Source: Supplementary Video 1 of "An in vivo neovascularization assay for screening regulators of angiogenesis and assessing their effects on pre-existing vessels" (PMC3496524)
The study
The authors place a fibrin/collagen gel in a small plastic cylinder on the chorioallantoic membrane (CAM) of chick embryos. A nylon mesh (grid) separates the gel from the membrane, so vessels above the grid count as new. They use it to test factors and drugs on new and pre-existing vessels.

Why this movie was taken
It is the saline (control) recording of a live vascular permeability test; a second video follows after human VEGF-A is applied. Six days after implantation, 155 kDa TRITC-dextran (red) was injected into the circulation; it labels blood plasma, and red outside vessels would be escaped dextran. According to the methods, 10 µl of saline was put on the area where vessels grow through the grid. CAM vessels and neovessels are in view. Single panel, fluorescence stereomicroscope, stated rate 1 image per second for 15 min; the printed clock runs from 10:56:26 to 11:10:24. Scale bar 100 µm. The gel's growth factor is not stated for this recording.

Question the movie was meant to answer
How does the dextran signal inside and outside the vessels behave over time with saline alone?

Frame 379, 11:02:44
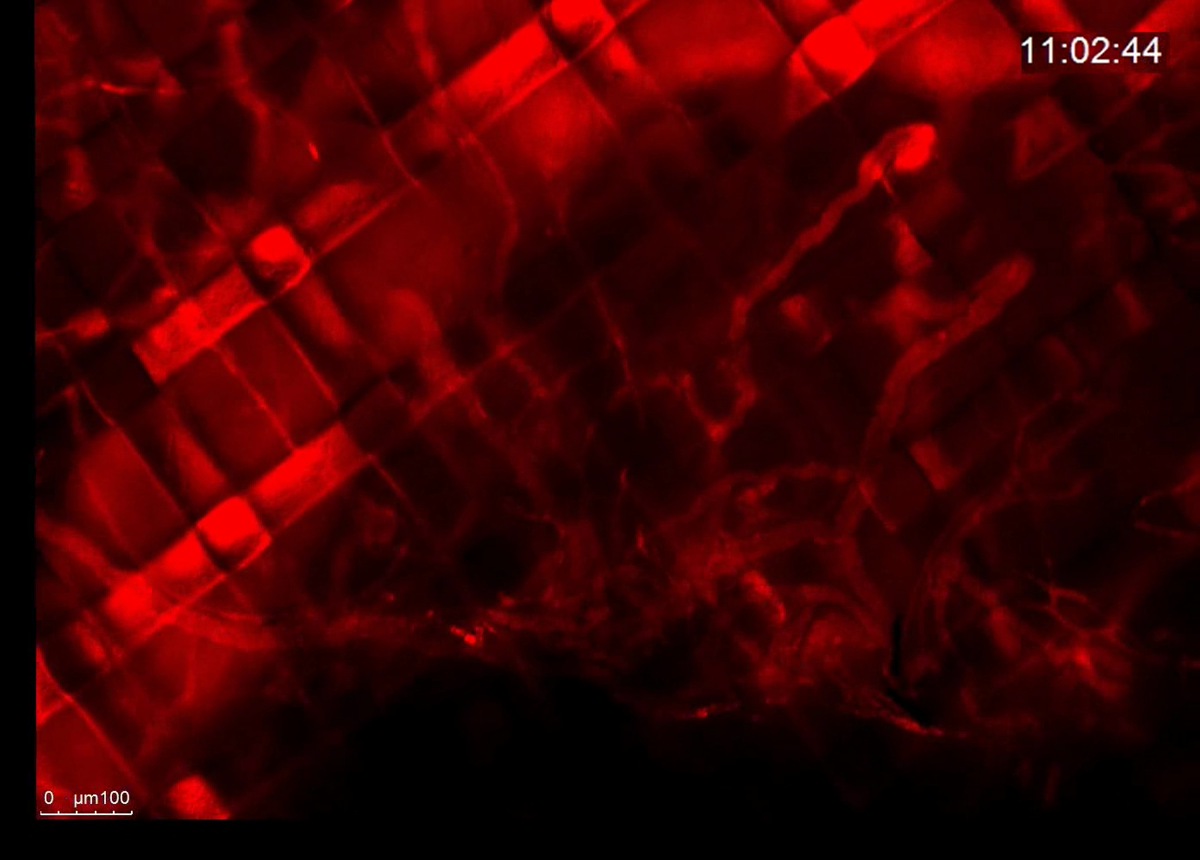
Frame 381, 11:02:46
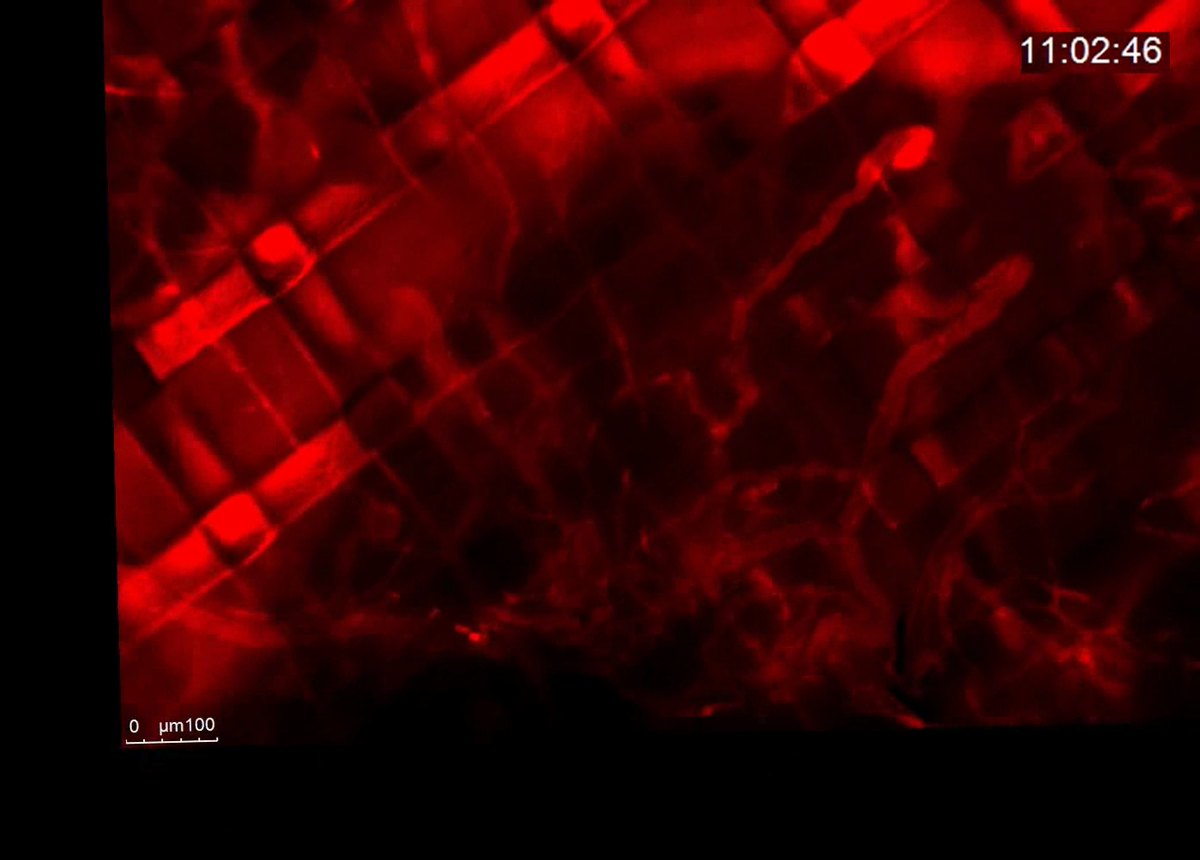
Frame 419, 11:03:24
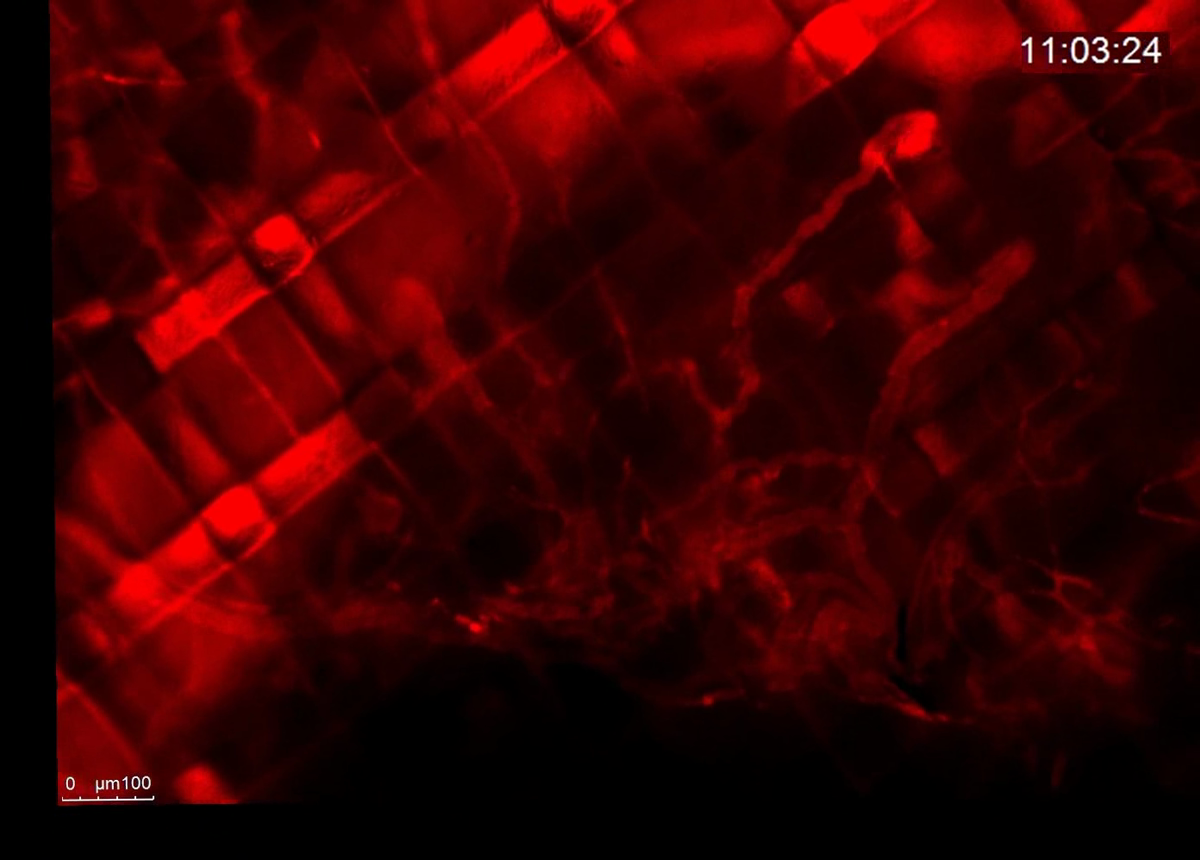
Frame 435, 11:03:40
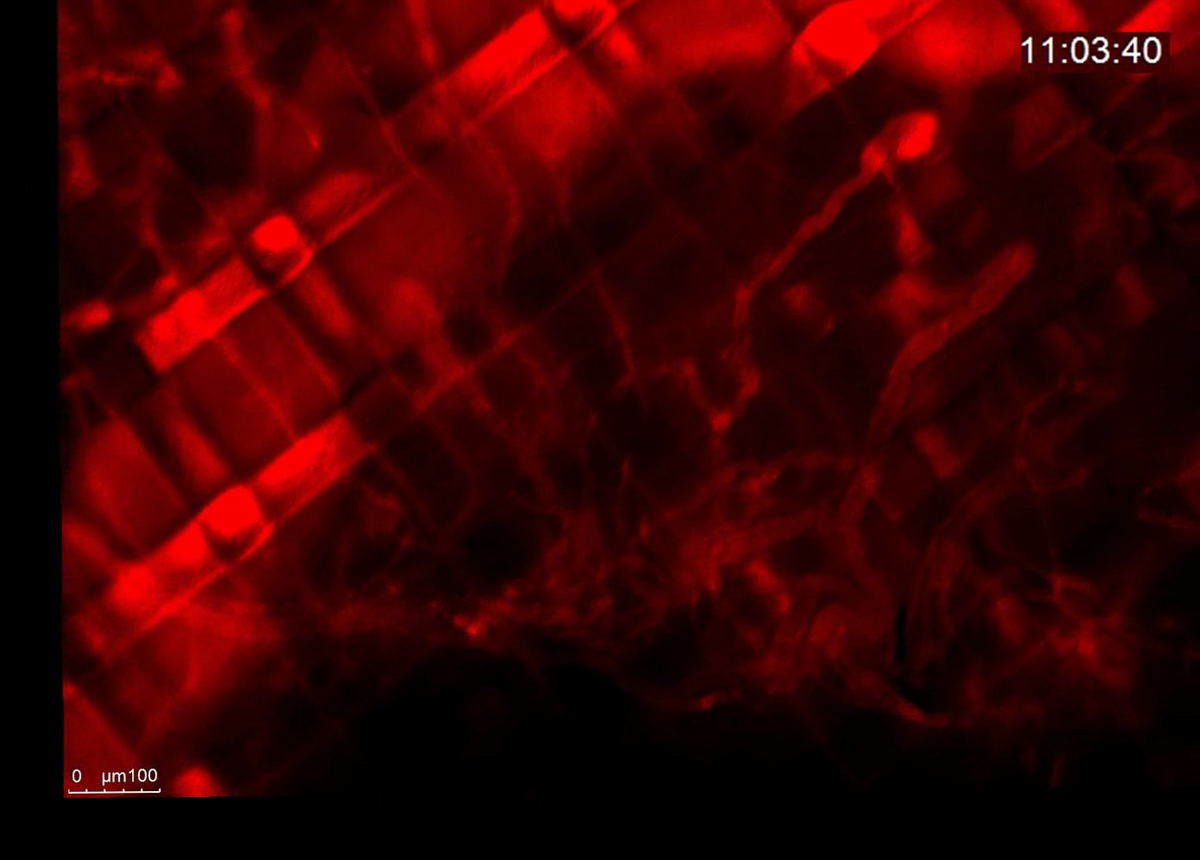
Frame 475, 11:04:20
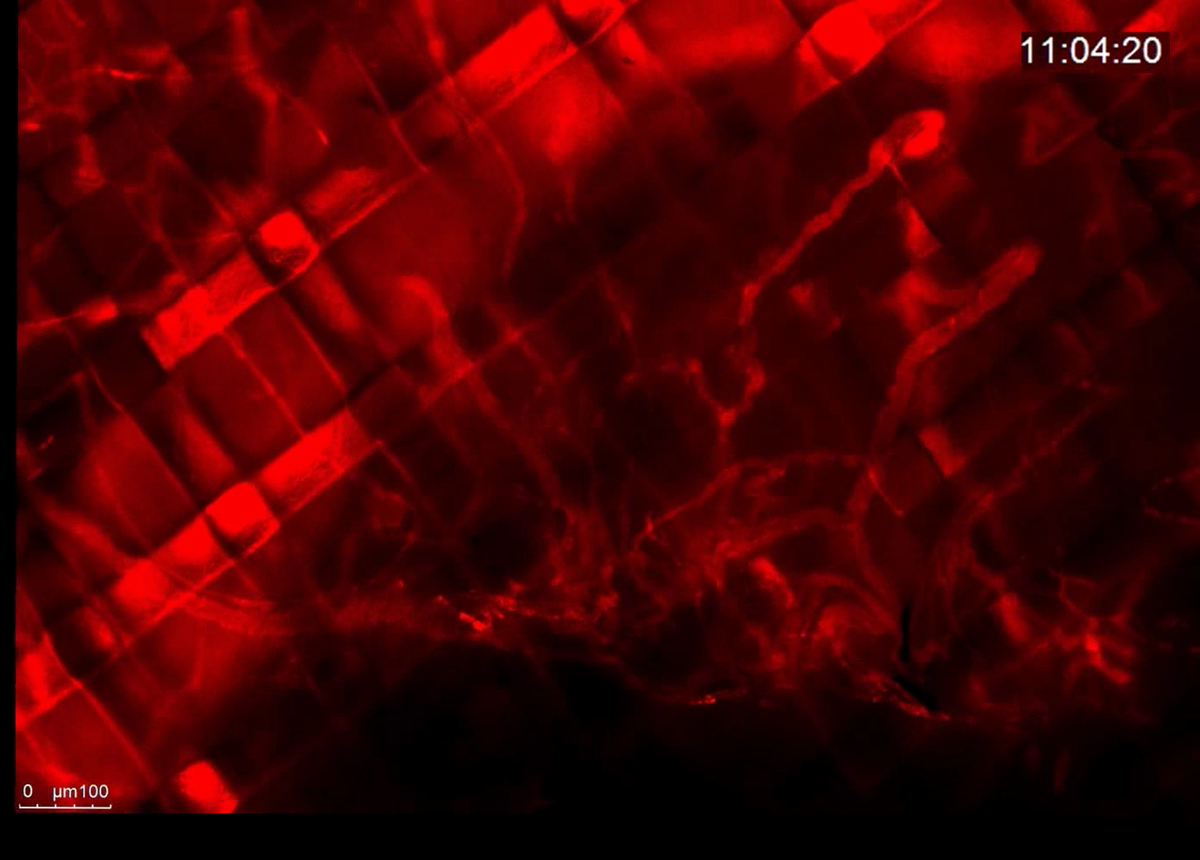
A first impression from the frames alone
Fixed dextran-bright points increase in number and brightness under saline alone. Seen: only a short bright streak is present here in the first minutes. Several points are clear by about 11:05, and a larger, brighter cluster remains to the end. The points return to the same places after every blur, including the lurch at 11:10:02, so they are not drifting plasma gaps. Earlier notes measured a gain of about a quarter in the cluster against about 10% in dark tissue between 11:06:28 and 11:08:14. Inference: 155 kDa dextran is probably being concentrated, either by uptake into endothelial or perivascular phagocytic cells, or by trapping at an immature or damaged wall. Smooth leak into gel should give a spreading haze and would not by itself give points. A control showing cellular-scale capture of tracer within minutes would affect how total extravascular signal is scored as permeability.

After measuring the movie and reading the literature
Dextran gathers at fixed spots; one patch disperses
In one chick embryo given only saline, a blood dye built up at a few fixed places beside new vessels, and most of the largest bright patch faded during the following VEGF recording, which suits dye pooled in an open space better than dye swallowed by cells, although the cause was not tested.

What could not be tested comes first. There is one embryo, widefield optics, no wall or cell marker, and the only other movie is the same field after a VEGF-A drop. The cause of what follows is inferred.

New vessels in this gel leak at rest. The whole picture brightens from about 48 to 80, and the authors plot such a rise as "basal level of leakage". The reader's point is that dye also gathers at fixed places. The pixels agree for three sites out of three followed. The left streak gains 2.7-fold over its surround and levels off; the beaded rim gains about 6-fold; the right cluster waits and then gains 8-fold, with half-rises near frames 131, 239 and 519. Points recur in place above chance. Focus alone does not explain the cluster: late frames blurred by 8 px still show a core-to-surround ratio of 2.13, against 1.17 in sharp early frames.

The wider claim is weaker. Local contrast rose more than 1.3-fold in 9 of 23 late peaks against 2 of 11 in control areas, and in 6 of 20 against 1 of 20 when peaks were chosen early. At a loose threshold the number of peaks is constant; more of them become bright.

The reader proposed cellular uptake or trapping. In the VEGF movie the cluster's core falls from 214 to about 130 as its ring rises to meet it, while the streak beside it stays sharp. Of 27 peaks, 3 of 4 in the cluster fall by over 20% by frames 240-295, against 4 of 23 elsewhere. Dye inside healthy phagocytes should not disperse so fast, so I infer a pool in a space open to fluid: a leak pocket or a blind lumen, about 50% likely. That is trapping in a loose sense. Against full emptying, one spot in the cluster persisted past two minutes and total light in its box never fell (113 to 129), so the dye spread locally and removal is unproven. The streak and rim persist, and uptake or adhesion remains open there. The drop may simply have rinsed or diluted the pool; no VEGF-A effect is claimed.

The enlarged Fig. 3c shows the cluster absent at 0 min and present at 12 min in the control; the text read does not describe it. The nearest paper opened, on 158 kDa dextran in CAM, reports regional leak and quiet controls; discrete VEGFA leak points are known in mouse ear. What is left is a time course in one embryo: an ordinary kind of finding, showing that total brightness here mixes haze with local pools.

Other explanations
1. Uptake by phagocytes or endothelium: about 20% for B, about 35% for the small A and C points. For: points about 8-10 µm, fixed; A and C persist (19 of 23 peaks outside B do not fall by more than 20%); one B spot persisted longest; macrophages in CAM collagen plugs ingest liposomes. Against for B: most of its absolute core signal dispersed in about 2 min. Dying or detaching labelled cells are not excluded.
2. Late-opening, slowly filling plasma-only vessel segments: about 20%. For: capillary-like shapes, plateau of A, step at frame 475. Against: brighter than perfused vessels; no flow resolved at 2 s sampling. Overlaps the blind-lumen form of the best explanation.
3. Focal drift as the main cause: about 7%. For: upper vessels lose sharpness, loose peak counts constant, many peaks brighten only with the field. Against: matched-blur test.
4. Gain or display scaling: under 3%; cannot take core/surround from 1.17 to 3.1.
5. Dye bound to fibrin or damaged wall: not separable from 1 for A and C; dispersal argues against firm binding in B.

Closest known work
Nearest: PMC3315578 (opened in passages): 158 kDa TRITC-dextran in chick CAM; leak within 30 min of VEGF, none significant in PBS controls over 3 h, regional differences in tumours. Same tracer class and tissue; the passages read give no fixed pools at rest and no dispersal.
PMC3496524 (source, opened): same field, total basal leak plotted, spots visible but not described.
PMC6048163 (opened in passages): discrete leakage points in mouse ear after VEGFA, under 2 min, not after PBS. Differs in stimulus, species and mature vessels.
PMC7822194 (opened in passages): CAM macrophages with collagen/mesh onplants ingest liposomes; no dextran imaging in passages read.
What is left as new: the time course, in one embryo, of fixed spots filling one after another under saline and the later dispersal of one cluster.

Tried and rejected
First registrations failed (VEGF correlation near 0) and were replaced by sequential registration and template matching (0.96-0.99 after the first frames). Rejected: a plain rise in detectable point number; a uniform rise at all points (only 9 of 23 late peaks gain local contrast above 1.3-fold); complete emptying of B in two minutes (2 of 4 peaks, box total not falling); focus-only and gain-only causes. Searches for vascular bursts, sprout-tip pools, blood lakes, dextran uptake and leakage sites gave no closer match in titles and abstracts; not proof of absence.

